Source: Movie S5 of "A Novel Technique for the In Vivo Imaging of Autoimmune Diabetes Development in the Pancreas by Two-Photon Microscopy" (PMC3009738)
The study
The authors surgically expose the pancreatic tail of living, anaesthetised mice on a heated custom stage and use two-photon microscopy to film immune cells, beta cells and blood vessels, in normal mice and during diabetes induction.

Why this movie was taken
It is the normal condition, without diabetes induction. The mice carry CD11c-eYFP (dendritic cells) crossed to MIP-GFP/RIP-GP (GFP in beta cells, so islets are green). Texas-Red dextran (70 kDa, magenta), injected intravenously, labels the vessels; the injection time is not stated. Left: 3D view with two bright islets; dendritic cells yellow; yellowish colour in the islets is spectral bleedthrough; grid lines 50 µm apart; 35 slices 8 µm apart. Right: three closer views of dendritic cells (apparently shown in green) and vessels (magenta), projections 50-70 µm deep. Time resolution 1 min. The left clock runs 0-59 min; the right panels have a separate clock, which reads 7 min in the last frame, so they may loop.

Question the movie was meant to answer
Where are dendritic cells in the normal pancreas relative to islets and vessels, and how do their position and shape change over time, if at all?

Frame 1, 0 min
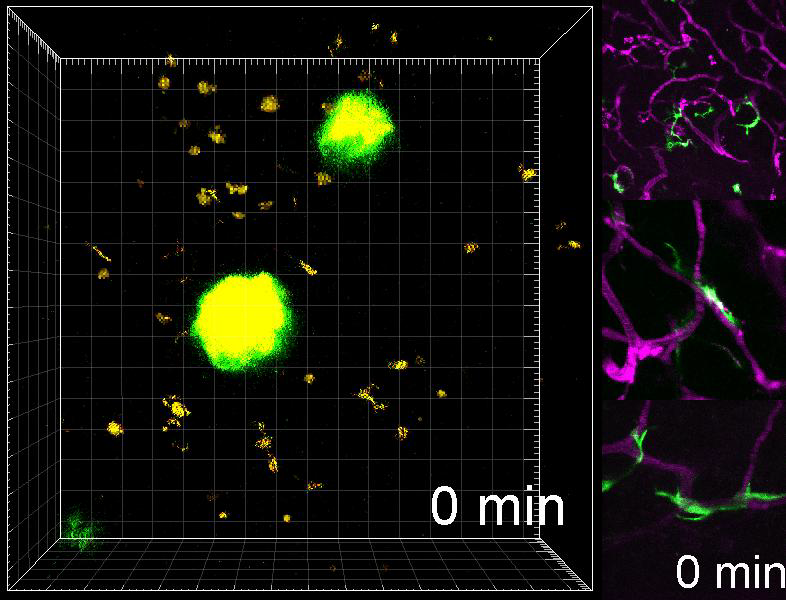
The resting pancreas keeps a sparse network of CD11c-eYFP dendritic cells in place as sentinels. In tissues generally, such cells sample antigen through their processes and, when alarmed, mature and can carry it to draining lymph nodes. Here they share the tissue with GFP-labelled beta cells, clustered in islets that sense glucose and secrete insulin into the blood, and, in the closer views, with capillaries filled by 70 kDa dextran, which an intact endothelium largely retains. The 3D view shows no dextran yet, so its dark space could hold vessels as well as enzyme-secreting acinar tissue.

In this state without diabetes induction, the dendritic cells are scattered singly or in small groups around two compact islets, roughly 120 and 150 µm across, with no dense cuff of them at either border; a faint GFP patch at the volume's corner may be part of a third islet. Whether any sit inside the islets cannot be judged, because beta-cell GFP bleeds into the eYFP channel. CD11c would not name them with certainty anyway, since islet-resident macrophages also carry it (PMC5938291). Some cells look compact, others elongated or branched; in the closer views, several stretch processes along capillaries or curve around small spaces, perhaps following the acini. Dextran there outlines vessels without an obvious diffuse leak, arguing against marked inflammation.

One time point cannot show motility. The recording will test whether these cells patrol, approach islets, or stay anchored while only their processes move, giving a baseline for autoimmune attack.

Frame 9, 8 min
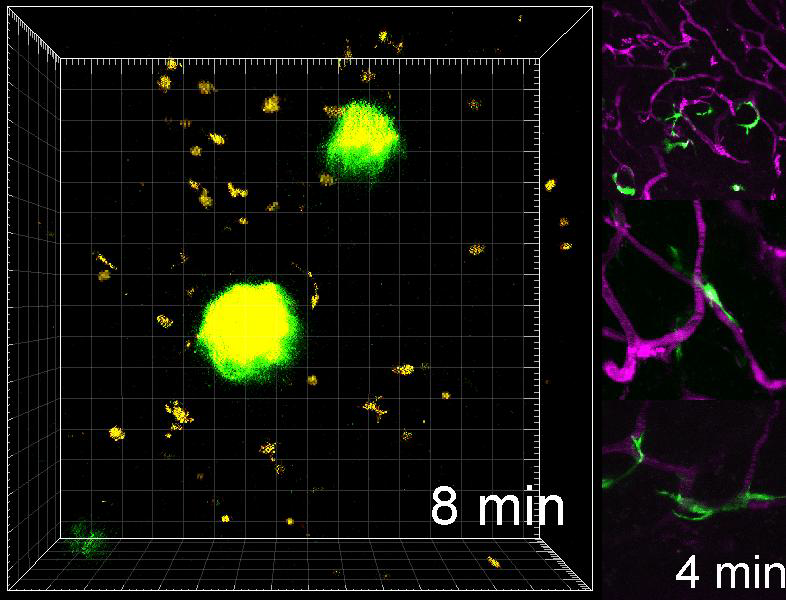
Most dendritic cells hold their ground while reshaping slightly, but at least one is migrating. The elongated cell near the upper shoulder of the larger islet travels steadily down its flank, trailing a thin process, in a curve that roughly parallels the border. The living tissue is sliding unevenly: both islets shift nearly 20 µm in 8 min, while the dendritic cells around them shift only 0-13 µm, as if layers at different depths move past each other. The cell gains about 35 µm measured against the islet and nearly 50 µm against a neighbouring cell, 4-6 µm/min. In resting mouse skin, dermal dendritic cells crawl at about 4 µm/min (PMC2583051), so ordinary actomyosin-driven crawling is enough, probably along a capillary or stromal track. One track past an islet does not show attraction, and contact cannot be judged in projection.

In the closer views, by 4 min on their clock, cell bodies lying along vessels stay put while some processes change: one thin process shortens, and a cell in the widest view arcs further around a small space. This fits local sampling, though slight focus shifts could contribute. A few cells newly visible toward the volume's edges probably drifted into view rather than being recruited.

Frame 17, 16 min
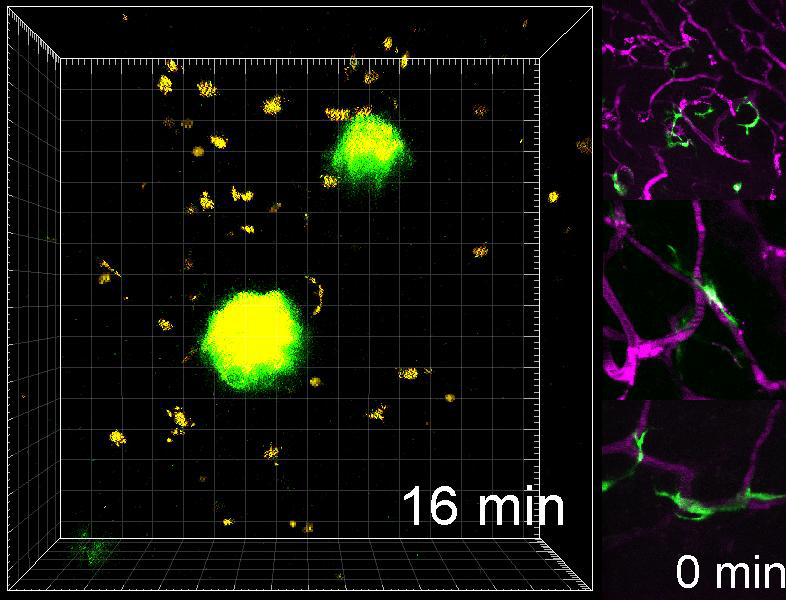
The migrating dendritic cell beside the larger islet has stopped advancing, so its earlier run now looks like one bout of movement followed by a pause. From 8 to 16 min its lower end keeps almost exact pace with the drifting islet. Meanwhile its compact front spreads into a thin arc about 60-75 µm long, briefly showing a small spur. Probably the cell has anchored and is redistributing cytoplasm along its track, sampling rather than crawling, though weaker signal from a depth shift could contribute.

Elsewhere, cell bodies largely stay in place while shapes change. A hooked cell between the islets raises a short arm by about 14 min and draws it in again by 16 min. A branched cell beyond the larger islet seems to lose its arms, but a cell close by fades away over the same minutes, so sinking out of the imaged depth could explain both. Along the top of the smaller islet, eYFP signal emerges as the GFP edge slides away from it, so this cell was probably unmasked rather than recruited. The closer views have looped back to 0 min and add no new time.

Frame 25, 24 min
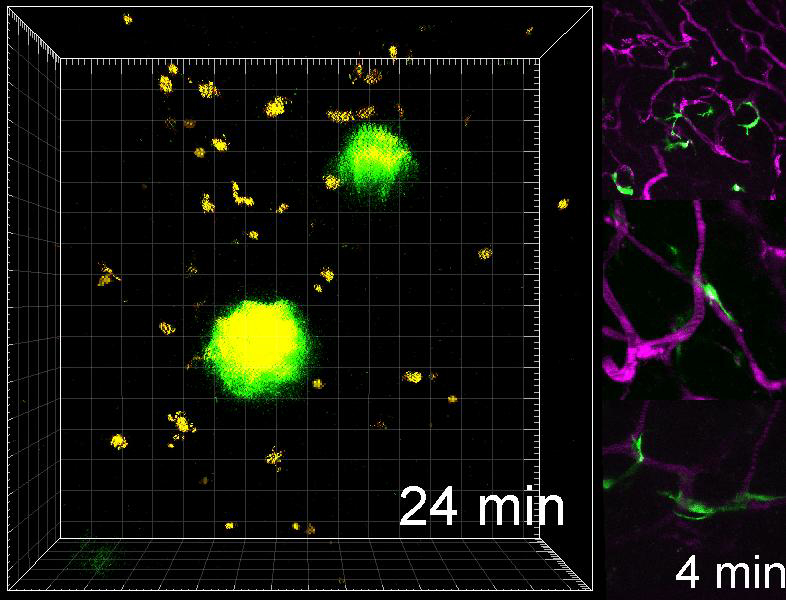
The dendritic cell beside the larger islet reverses course. Over about 3 min it withdraws the long arc that lay along the islet flank, gathers into a compact body near the arc's upper end by 20 min, then moves outward, ending at 24 min as a body with a small trailing piece. Measured against the drifting islet, the body gains roughly 20–30 µm after rounding up. This weakens my reading that the cell had anchored; the spread arc now looks more like a turning phase. Probably actomyosin contraction pulled in the old front while polarity was rebuilt at the other end, though movement in depth could contribute. Turning away argues against capture by the islet.

The hooked cell between the islets keeps its place but extends an arm and holds it for several minutes, fitting local probing. A cell beyond the larger islet dims and others vanish near the edges, as the smaller islet also fades, so drift out of the imaged depth is likelier than departure. The closer views replay earlier times.

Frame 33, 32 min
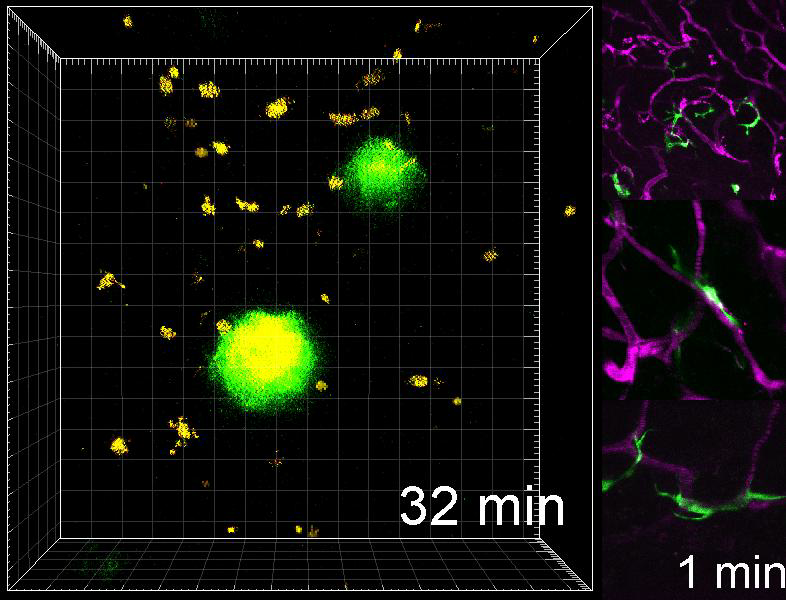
The dendritic cell that left the larger islet now makes its fastest run so far, heading away through the tissue between the islets. Against the drifting tissue it covers roughly 120 µm in 8 min, about 15 µm/min in projection, several times its first bout. It is drawn out into a rod about 50 µm long around 28 min, then shortens again, ending beside small, stationary neighbours. Such speed suits adhesion-light amoeboid crawling, with front protrusion and rear contraction, probably along open stroma or a vessel, though no vessel is labelled here. At 32 min it is level with the smaller islet but still about a cell's run away, so nothing yet shows attraction.

The "trailing piece" noted at 24 min stays behind, so it is a separate cell or a shed fragment.

The hooked cell stays put and pulls in its arm, which returns briefly at 29-30 min. At the larger islet's border, a thin process shows until about 29 min and then fades, while an eYFP body becomes distinct at the upper shoulder. Both islets are still sliding past their neighbours, by about 20 µm in these 8 min, and their GFP is dimming, so this body was probably unmasked rather than recruited.

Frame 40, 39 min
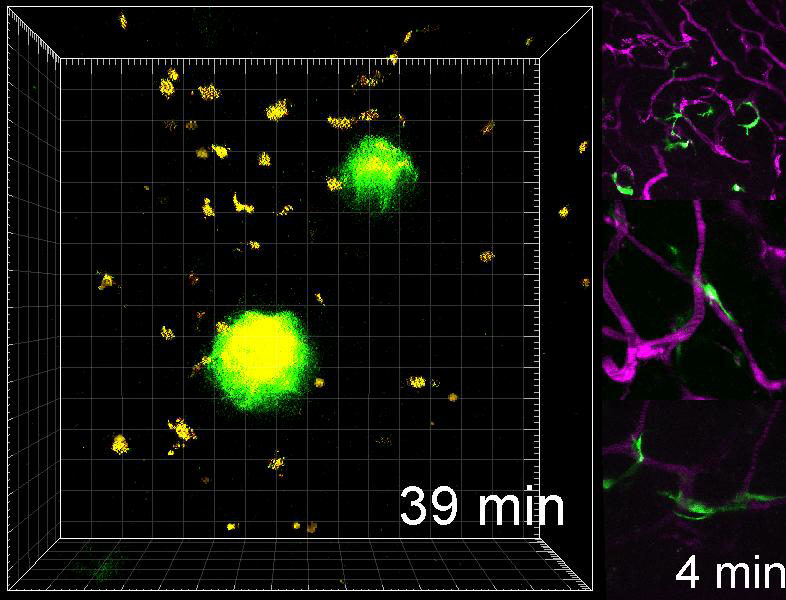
The roving dendritic cell turns toward the smaller islet, stays about a minute and leaves. From 32 to 34 min it crosses to a stationary eYFP cell at the islet border and lies beside it. By 35 min what is almost certainly the same cell is already heading away, zigzagging toward another pair of dendritic cells, while the border cell stays put. Its path is roughly 165 µm in 7 min, over 20 µm/min in projection, in even steps from minute to minute. Such a fast, compact, turning cell suits amoeboid search with brief contacts at most, not chemotactic capture by beta cells; whether the cells touched is unresolved. Dendritic cells in resting mouse skin average about 4 µm/min (PMC2583051), so this may be another CD11c-positive leukocyte, such as a monocyte-derived cell.

The hooked cell again extends an arm from 38 min. In the same two minutes both islets, which had been sliding one way since the start, jump back nearly 20 µm while most dendritic cells hardly move. The eYFP signals that emerge at the larger islet's flank and near the volume's edges come with this jump, so they probably reflect a changed depth rather than recruitment.

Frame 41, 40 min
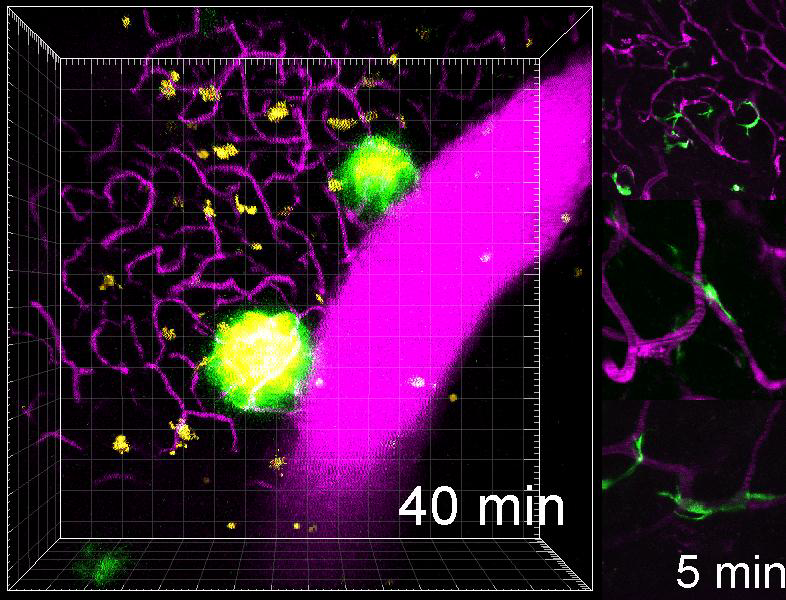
The islets are now seen to lie in a dense vessel bed. Between 39 and 40 min, dextran signal appears throughout the vessels at once: a looping capillary network and a vessel roughly 180 µm wide, probably a vein, with both islets beside or overlapping it in projection. If this is the injection, blood flow has distributed the dye in under a minute, as expected in a perfused mouse. But islet GFP also brightens in this minute, even in the faint corner patch away from labelled vessels and without any matching shift in position, so the imaging settings probably changed too and the speed of filling cannot be read from it. Bright lines across the larger islet suggest capillaries over or within it, the route by which beta cells would sense glucose and release insulin. The fairly sharp edges suggest no gross leak.

Much of the dark space beside the islets was therefore vessel, not acinar tissue. Several dendritic cells overlie the large vessel and have barely moved, so they are probably above, below or attached to its wall, not free in the blood. The roving cell reaches the stationary pair it was heading for and merges with one of them in projection. The hooked cell stays put with its arm still out, showing no immediate response to the dye.

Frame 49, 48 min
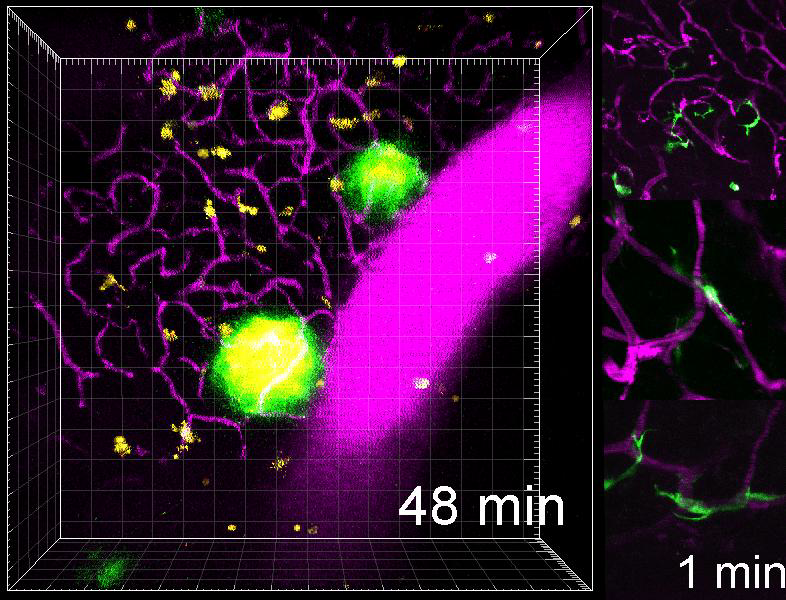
The perfused bed retains its dextran for at least 8 min. Capillaries stay sharply outlined, the space between them does not brighten appreciably, and branched lines across the larger islet become clearer. That fits a largely intact endothelial barrier, although slow leak of a 70 kDa tracer could escape notice.

The large vessel's labelled profile shrinks and dims toward its ends, exposing an eYFP cell at its outer edge and more of the larger islet. It does so in step with the islets, which slide roughly another 15 µm while the capillaries keep their brightness, so a different depth of the same vessel is likelier than constriction or falling dye.

Most dendritic cells hardly move, so no general recruitment follows labelling. Two do travel. The rover passes its stationary pair by 42 min, then slows to about 15 µm/min and settles as a compact body near the end of a capillary away from the islets. A second eYFP cell, over the upper part of the large vessel, advances roughly 50 µm away from the smaller islet in 8 min while other cells overlying the vessel stay still. It could be crawling on the wall or in tissue above or below it; the projection cannot say. The hooked cell keeps its place, drawing its arm in and extending it again around 44-45 and 48 min. The closer views replay.

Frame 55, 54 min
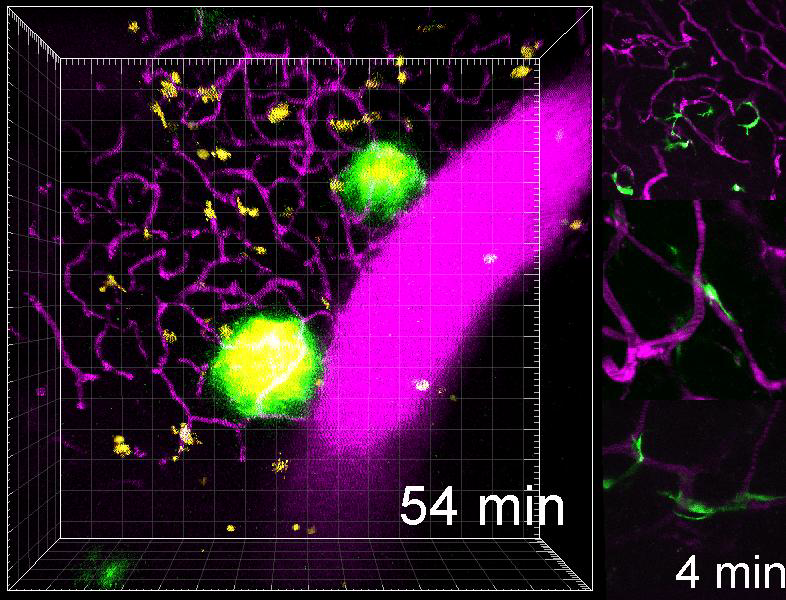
Most CD11c-positive cells remain sessile sentinels, but a small fast subset is clearly on the move, so the rover is not unique. Beyond the smaller islet, one compact eYFP cell comes into view at about 50 min and crawls inward past the upper end of the large vessel, roughly 70-85 µm in 4 min. A second travels in from the volume's far edge, and by 53-54 min they lie side by side. The cell crossing over the large vessel gains roughly another 50 µm by 53 min and then stops. The islets shift only a few micrometres, so this is active motility, probably amoeboid. The two newcomers may be meeting or following a shared stromal path; contact is unresolved in projection, and none of these cells reaches an islet.

Above the smaller islet, one eYFP body becomes two adjoining pieces, either a stretching cell or two overlapping cells drawing apart. The rover stays within about 15 µm of its capillary until 52 min, then stretches into a rod about 55 µm long by 53-54 min. The hooked cell keeps its body in place and again extends its arm from about 51 min.

The large vessel narrows and dims a little further, apart from a brief recovery at 49 min, each time in step with small shifts of the islets; this strengthens the view that its earlier shrinkage was a depth change. Capillaries still hold dextran without haze.

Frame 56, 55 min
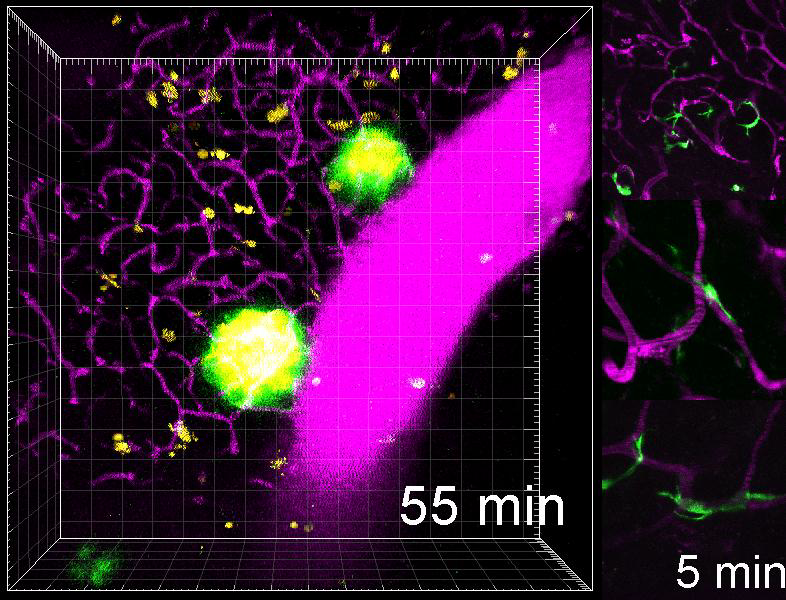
The pancreas moves abruptly within this minute. Both islets shift about 20-30 µm with the large vessel, and the capillary network shifts with them by roughly 15-25 µm, while most dendritic cells barely move. A difference shared by so many cells cannot be migration. It probably reflects uneven breathing or gut motion that slides tissue layers at different depths past each other. Many dendritic cells therefore lie in another layer from the capillaries they appear to overlie and cannot be attached to them. The eYFP cell now overlapping the smaller islet's edge was likewise overrun by the moving islet, not seen entering it. Slow speeds measured against the islets are unreliable; the long runs remain convincing.

The two cells that met at the upper end of the large vessel stay together: their spacing hardly changes, and one stretches toward the other. The two pieces above the smaller islet nearly double their spacing, but the outer one moves exactly with a capillary beside it, so the sliding layers can explain that. The rover does move on its own, rounding up about 25 µm onward beside motionless neighbours, as if retracting its rear.

Dextran signal strengthens across the large vessel's lower end, and new capillaries appear at the volume's edge, but the capillaries already in view do not brighten. That argues for a depth change rather than a fresh dye bolus, dilation or new perfusion.

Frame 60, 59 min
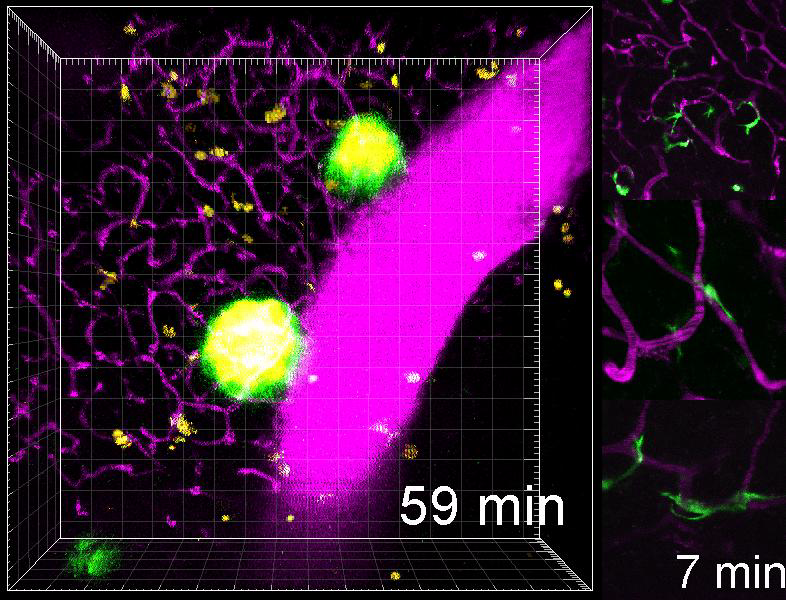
The uninduced pancreas ends the recording as it began: mostly anchored CD11c-positive cells, a few brief movers, and no gathering at either islet. The islets and vessels slide a further 15-20 µm until 57 min, almost back to where they stood at the start, and then settle. Near the upper end of the large vessel, the two cells that met travel on together, gaining roughly 20 µm on the drifting tissue in 2 min; then the leading one slows and bends into an arc with the other against it, perhaps another run followed by local probing. A third cell emerges at the vessel's edge behind them from 56 min. The cell that had crossed over the large vessel now shifts back by about 70 µm, only about half of it explained by drift. The rover runs another 45 µm or so farther from the islets by 58 min, past neighbours that do not move.

On the large vessel's outer side, several eYFP cells emerge within 1-2 min. Such simultaneous appearance suggests a depth shift, not recruitment. Two of them then close from roughly 45 to 20 µm apart, probably by crawling, though uneven drift could contribute.

The dextran-filled capillaries still show no obvious haze, and in the closer views cell bodies remain along vessels to 7 min. This fits steady-state surveillance, but the recording cannot show antigen uptake or transport.

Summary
In the uninduced mouse pancreas, CD11c-eYFP dendritic cells stand as scattered sentinels among vessels and GFP-labelled islets. Elsewhere, such cells are known to sample antigen and carry it to lymph nodes; neither step is visible here.

Most cell bodies kept their places for 59 min while their outlines changed. A hooked cell between the islets extended and withdrew an arm repeatedly, from about 14 min onward. A few cells travelled. One moved along the larger islet's flank (0-8 min), spread and rounded up (16-24 min), then ran through the tissue at about 15 and later over 20 µm/min, passing beside the smaller islet at about 34 min and slowing near a capillary by 48 min before moving on. Another crossed over the large vessel (40-53 min), and two met at its upper end after 50 min.

From 40 min, dextran outlined a looping capillary network, lines across the larger islet and a large vessel, probably a vein. No obvious haze formed, consistent with a largely intact endothelium. Islets and vessels slid past many dendritic cells, by about 80 µm in the first 37 min and largely back after 54 min, so slow speeds and apparent contacts are unreliable.

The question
The movie answers partly. Dendritic cells lie singly or in small groups through the tissue; a few border the islets, without a dense cuff (0, 24, 39, 59 min). From 40 min many overlie or lie near capillaries, but at 55 min the capillaries shifted 15-25 µm while most of these cells stayed, so many are not attached to the vessels they overlie. In the closer views several cell bodies do stretch along vessels (0-7 min, replayed). Most cells stay put with modest shape changes; a few migrate, but none visibly accumulates at an islet.

Cells inside islets cannot be assessed because GFP bleeds into the eYFP channel. Projection leaves contact with vessels or islets unproven, vessels are unlabelled in the 3D view before 40 min, and one mouse's hour cannot establish the general norm.

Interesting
1. A few CD11c-positive cells move fast while their neighbours stay still, well above the roughly 4 µm/min of dendritic cells in resting mouse skin (PMC2583051). They could be monocyte-derived cells or dendritic cells leaving the tissue. I am sure of the long runs and fairly sure that one cell made most of them. Photoconverting single cells, adding monocyte reporters and blocking CCR7 would help separate these.

2. The hooked cell repeatedly extends an arm from a stable body, suggesting local probing. I am moderately sure of the shape change and unsure of its function. Macrophages inside isolated islets, also CD11c-positive, probe with filopodia in a comparable way (PMC5938291). Faster, finer z-stacks with a fluorescent antigen and a drift reference would show whether the arm moves and takes up material.

3. In the widest closer view, dendritic cells curve around small unlabelled spaces, perhaps embracing acini or ducts and monitoring exocrine tissue as well as islets. The curvature is clear, but what it encloses is a guess. Acinar, ductal and basement-membrane labels would identify it; ablating these cells and then measuring tolerance to acinar antigens would test their role.

